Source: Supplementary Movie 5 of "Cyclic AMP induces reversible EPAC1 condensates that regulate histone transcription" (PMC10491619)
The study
The authors express tagged EPAC1 in human HEK293 cells, which have been reported to lack their own EPAC1, raise cyclic AMP with drugs, and ask where EPAC1 goes and what it does in the nucleus.

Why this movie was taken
It is part of a set of tests of the physical nature of nuclear EPAC1. Live confocal imaging of HEK293 cells transfected with EPAC1-YFP (green; brightness reports the local amount of the tagged protein). Single panel, one colour, no DNA marker. The label FSK-IBMX marks treatment with forskolin (activates adenylyl cyclases) plus IBMX (blocks cyclic AMP breakdown), which together raise cyclic AMP. The supplement calls the cells pre-treated, but the first frame carries only the EPAC1-YFP label and the last adds FSK-IBMX, so the exact time of addition is unsure. Any arrows were added by the authors. 20 frames; frame interval and scale are not given for the movie.

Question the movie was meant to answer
How is EPAC1-YFP distributed in the nucleus over time, and how do any bright structures there behave, singly and relative to their neighbours?

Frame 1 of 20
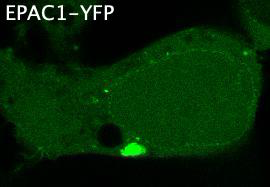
EPAC1 is a cyclic AMP sensor. From other work, its regulatory region folds over its catalytic region until cyclic AMP binds; the protein then opens and activates the small GTPases Rap1 and Rap2. It is also known to dock at the nuclear envelope, partly through the nuclear-pore protein RanBP2 (PMC12226364), and to reach the plasma membrane when cyclic AMP rises (PMC5093460). Forskolin plus IBMX should push cyclic AMP up by driving its synthesis and blocking its breakdown, and the experiment asks whether EPAC1 then reorganises inside the nucleus.

Here one HEK293 cell holds EPAC1-YFP mostly in a dispersed state. The protein fills the cytoplasm and, at a similar or slightly higher level, the large nucleus, which is identified without a DNA marker by the thin, beaded EPAC1 line around it, as expected for binding at the envelope. The nucleoplasm is nearly even, with no distinct bright bodies, so any nuclear assembly has yet to become visible in this plane. The one large, intense deposit lies outside that line, between nucleus and cell edge beside a vacuole that excludes the protein; it is possibly an overexpression aggregate or protein gathered on membranes. A few small puncta sit in the cytoplasm and near the envelope. Whether cyclic AMP is already raised cannot be told from this frame.

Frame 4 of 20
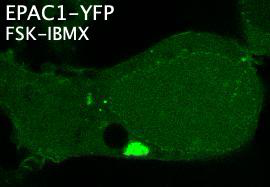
EPAC1 is still dispersed inside the nucleus as the treatment label appears, but it is already thinning out of the cytoplasm. The FSK-IBMX caption first shows in this frame, so the earlier frames are probably a baseline without drug, although the supplement's "pre-treated" wording leaves some doubt. If the caption marks addition, cyclic AMP may only just be rising.

Since the first frame cytoplasmic EPAC1 has dimmed by about a fifth and nuclear EPAC1 by only about 5%. The nucleus gains nothing in this plane, so net import is not supported. Early transfer to the plasma membrane is possible, as faint edge lines and curled protrusions carry EPAC1, but the fall began before the caption, so a change of cell shape or focal plane could also explain it.

The nucleus has no distinct bodies. A few barely raised patches lie near its lower and far edges, but at least one was already hinted at before the caption, so they cannot yet be called drug-induced condensates. EPAC1 still marks the beaded envelope. At the far end a second, oblique line has run inside the fainter outer one since frame 2, which suggests a folded or tilted stretch of envelope rather than a nucleus that has moved.

Beside the nucleus, scattered cytoplasmic EPAC1 became a compact, rod-like cluster before the caption. The large deposit persists.

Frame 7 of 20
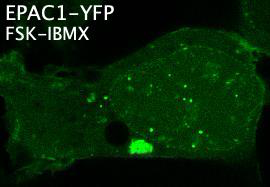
EPAC1 has begun gathering into discrete bodies inside the nucleus, while the cytoplasm loses protein to the cell edge. After the caption it first formed broad, faint patches, then a few puncta near the lower envelope, and within one more frame about thirteen compact puncta spread across the nucleus. A lag followed by near-simultaneous appearance at many sites suits nucleation once cyclic AMP-bound EPAC1 passes a threshold for self-association or scaffold binding; that mechanism is a guess, and no fusion is yet visible. In other work, direct EPAC1 activation for a few minutes also gives nuclear condensates in HEK293 cells (PMC12226364). The envelope still encircles the puncta, favouring a nuclear location, but a focal shift toward cytoplasmic puncta above or below the nucleus cannot be excluded. The patches persist among the puncta and could be nucleoli or looser assemblies.

Cytoplasmic EPAC1 has dimmed by about another fifth since the caption, mostly before the puncta spread. EPAC1 meanwhile strengthens along stretches of the cell edge and at the neighbour contact. Cyclic AMP is known to drive EPAC1 to the plasma membrane, so this order supports an active drug response in which the membrane responds before the nuclear bodies appear. The perinuclear dots predate these changes and largely hold their places.

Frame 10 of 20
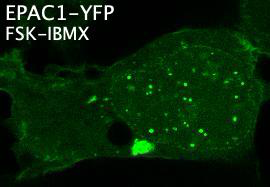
Nuclear EPAC1 assemblies are now growing in place while new ones form. Most of the earlier puncta can be followed at nearly the same positions, and several have become larger, brighter and rounder, notably the one just inside the envelope above the large deposit. With the newcomers, the nucleus holds roughly twice as many, including a companion beside a lower punctum and a bright body toward the far end. Their persistence within the envelope outline, with no matching crop in the surrounding cytoplasm, strengthens the nuclear reading.

EPAC1 between the puncta and in the cytoplasm looks somewhat dimmer, so the bodies probably recruit dispersed protein; bleaching or focus could contribute. Round growth suits a liquid-like condensate but does not prove it. Close neighbours, including the central pair, remain separate, so no fusion is visible; chromatin or a scaffold may restrain them.

The perinuclear dots, earlier described as holding position, have now faded or shifted, unlike the nuclear bodies. EPAC1 remains at the neighbour contact.

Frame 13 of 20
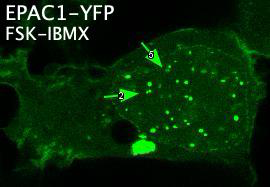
EPAC1 assemblies are now entering a stage where neighbours approach one another, alongside continued growth. The authors' arrows pick out two such pairs. In the first, two small bodies well inside the nucleus, in the half toward the vacuole, keep almost the same close spacing but now look joined by a narrow neck; in the second, toward the upper envelope, the partners held their distance and then drew about a third closer in the latest frame. The central pair has also narrowed its gap, with one partner dimming. None has yet become a single round body, so this is contact at most, and depth changes or limited resolution could mimic it. Local chromatin-constrained jostling probably brings neighbours together.

The far-end body has become larger and rounder, and several lower puncta have brightened, consistent with continued recruitment. The EPAC1 between them has stopped dimming, however, so protein may also arrive from the cytoplasm or from other depths.

Outside the nucleus, the rod-like cluster has left the plane, while EPAC1 gathers in an irregular, folding stretch of the lower cell edge. The cell's margin away from the nucleus has begun to pull inward, so piled-up membrane could brighten this edge as well as cyclic AMP-driven recruitment.

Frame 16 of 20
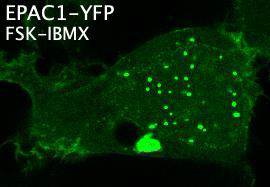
EPAC1 bodies now fuse, the strongest sign so far that they are liquid-like. In the first arrowed pair, the necked partners became one nearly joined body in the next frame, then a single compact, rounder body that persists. Its brightness is about the sum of its two partners, and its outline goes from nearly twice as long as wide to almost round. The second pair touched, then within a frame became one nearly round body, also about as bright as both partners together; in the latest frame it has flattened and dimmed, perhaps by leaving focus. Surface tension would pull merging droplets into one sphere; a partner leaving the focal plane could mimic a merger, but the neck, the rounding and the conserved brightness argue against it.

Proximity alone is not enough: the lower pair stays separate, and in the central pair one partner fades into a dim patch, probably by depth change or dissolution. Meanwhile, faint spots beside the first fused body have brightened into distinct puncta, so recruitment continues. A far-end body also brightens about fourfold in one frame from a faint spot at the same place, which may be a body moving into the plane. The plane through the nucleus seems to shift in the latest frame, when many bodies change at once.

Outside the nucleus, the large deposit has joined its neighbouring patch without rounding, suggesting a less fluid or membrane-bound material.

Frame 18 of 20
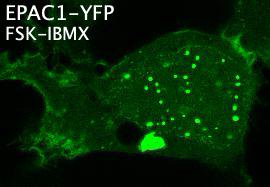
The EPAC1 bodies shift together as the nucleus that holds them turns and flattens, and close neighbours can separate again. In the lower pair, which I used to show that proximity is not enough, the larger body moves away while a dim patch stays where the smaller partner was, so their spacing roughly doubles. The larger body gains none of the sudden brightness a merger would give, so fusion is not supported; the small partner more likely slipped out of focus or is dissolving. The second arrowed pair's merged body also blurs into a broad, dim patch.

Bodies near the upper envelope, at the far end and along the lower side drift in one rotational sense, by about four degrees, and the array also shortens by about 7% between the upper and lower sides. The large deposit and vacuole shift the opposite way to the nearby lower bodies. This shared motion strengthens the nuclear location and suggests that chromatin carries the bodies along. Near the vacuole, fine envelope dots now scatter over the nucleus instead of tracing one line, as if the plane grazes the envelope there, so several small puncta that fade or sharpen may only be changing depth.

The cell's margin away from the nucleus keeps pulling inward, faster than before, and EPAC1 is denser at the neighbour contact, perhaps through recruitment or membrane overlap.

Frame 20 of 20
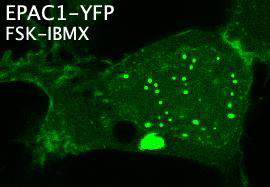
EPAC1 bodies now persist as separate droplets while the nucleus is drawn inward, with no clear new fusion. Bodies at the far end move inward most, those near the upper envelope move slightly down, and lower and opposite-side bodies shift much less, so the whole array shortens by about 5% along the nucleus with almost no turning. Rotation alone, my previous reading, does not explain this; compression or tilt of the nucleus is probably added, perhaps transmitted by the retracting cell edges. Because neighbours keep their arrangement, chromatin or another nuclear framework probably carries them.

Contact does not always lead to fusion. Two far-end bodies came close enough to look bridged in frame 19 and have drawn apart again, so an elastic framework may pull neighbours back, or the partners may have lain at different depths. Two bodies near the upper envelope also come closer but stay distinct. The largest far-end body, which was oval earlier and rounder in frame 18, is oval again, which may be deformation or movement during the scan. Looser patches fade while compact bodies remain, through dissolution, exchange or loss of focus.

Together, growth, necking and rounding favour liquid-like EPAC1 condensates appearing after the drug caption. Internal exchange, cyclic AMP dependence and function remain untested here.

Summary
EPAC1 is a cyclic AMP sensor, known from other work to open when it binds cyclic AMP and activate Rap GTPases. In frame 1, EPAC1-YFP is dispersed through cytoplasm and nucleus, marks the nuclear envelope and forms one large deposit outside it. The FSK-IBMX caption appears at frame 4, although the actual time of addition is unsure. The cytoplasm dims by about a third between frames 1 and 6 and EPAC1 sharpens at the cell edge, before most nuclear bodies appear. By frame 7, EPAC1 has gathered into about thirteen puncta within the envelope outline, and by frame 10 into about twenty-five. Many grow in place while the signal between them dims, probably because they recruit dispersed protein; later they keep growing although that signal no longer falls. Neighbours approach (frame 13) and two pairs merge (frames 14–15), as expected if surface tension shapes them. From frame 16 most bodies persist and shift as an array while the nucleus turns and tightens. The cell margin has been retracting since about frame 8. Cyclic AMP binding probably promotes assembly, but the mechanism is not shown.

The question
The movie answers this partly. Nuclear EPAC1 changes from nearly even (frames 1–4) to many compact bodies (frames 7–20). Singly, they appear, grow, often round up, and sometimes fade. Most neighbours stay apart, but the two arrowed pairs coalesce. The first is the best case: two partners, necked at frame 13, then one almost round body by frame 16 that persists, as bright as both together. The second also merges with its brightness conserved and is nearly round at frame 15, but blurs into a dim patch by frame 18. The lower pair separates rather than fuses, and a far-end pair touches at frame 19 and parts again. This favours liquid-like condensates without proving it: one plane, one cell, no DNA marker and no untreated control. The paper's companion movies add support in other cells: the bodies largely disperse after drug rinse and re-form on restimulation, nearly all dissolve in 1,6-hexanediol, and a bleached body regains most of its brightness.

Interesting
1. The nuclear bodies largely keep their arrangement, even when they shift together late, and touching neighbours can part. Chromatin or another framework may hold them and limit fusion; in simulations of nucleoli, the chromatin network raises a barrier to coalescence (PMC8613291). Moderately sure. Test: co-image labelled chromatin in 3D, track distances between bodies, and loosen or compact chromatin.

2. The large deposit beside the nucleus exists before the caption, joins a neighbouring patch by frame 16 and stays irregular to the end. EPAC1 may form a different, less fluid or membrane-bound material there, or an overexpression aggregate. In the hexanediol movie a similar perinuclear deposit shrinks but persists while almost all nuclear bodies dissolve, which fits a different material. Moderately sure that it differs, unsure what it is. Test: compare photobleaching recovery in both kinds of body, add organelle and aggresome markers, and lower expression.

3. EPAC1 strengthens at the neighbour contact and folding margins while the cell edge retracts. Active EPAC1 may signal to Rap and adhesion there, or membrane may simply pile up. Moderately sure of enrichment, unsure of cause. Test: a membrane dye for ratio imaging, a Rap activity sensor, and a cyclic AMP-binding mutant.

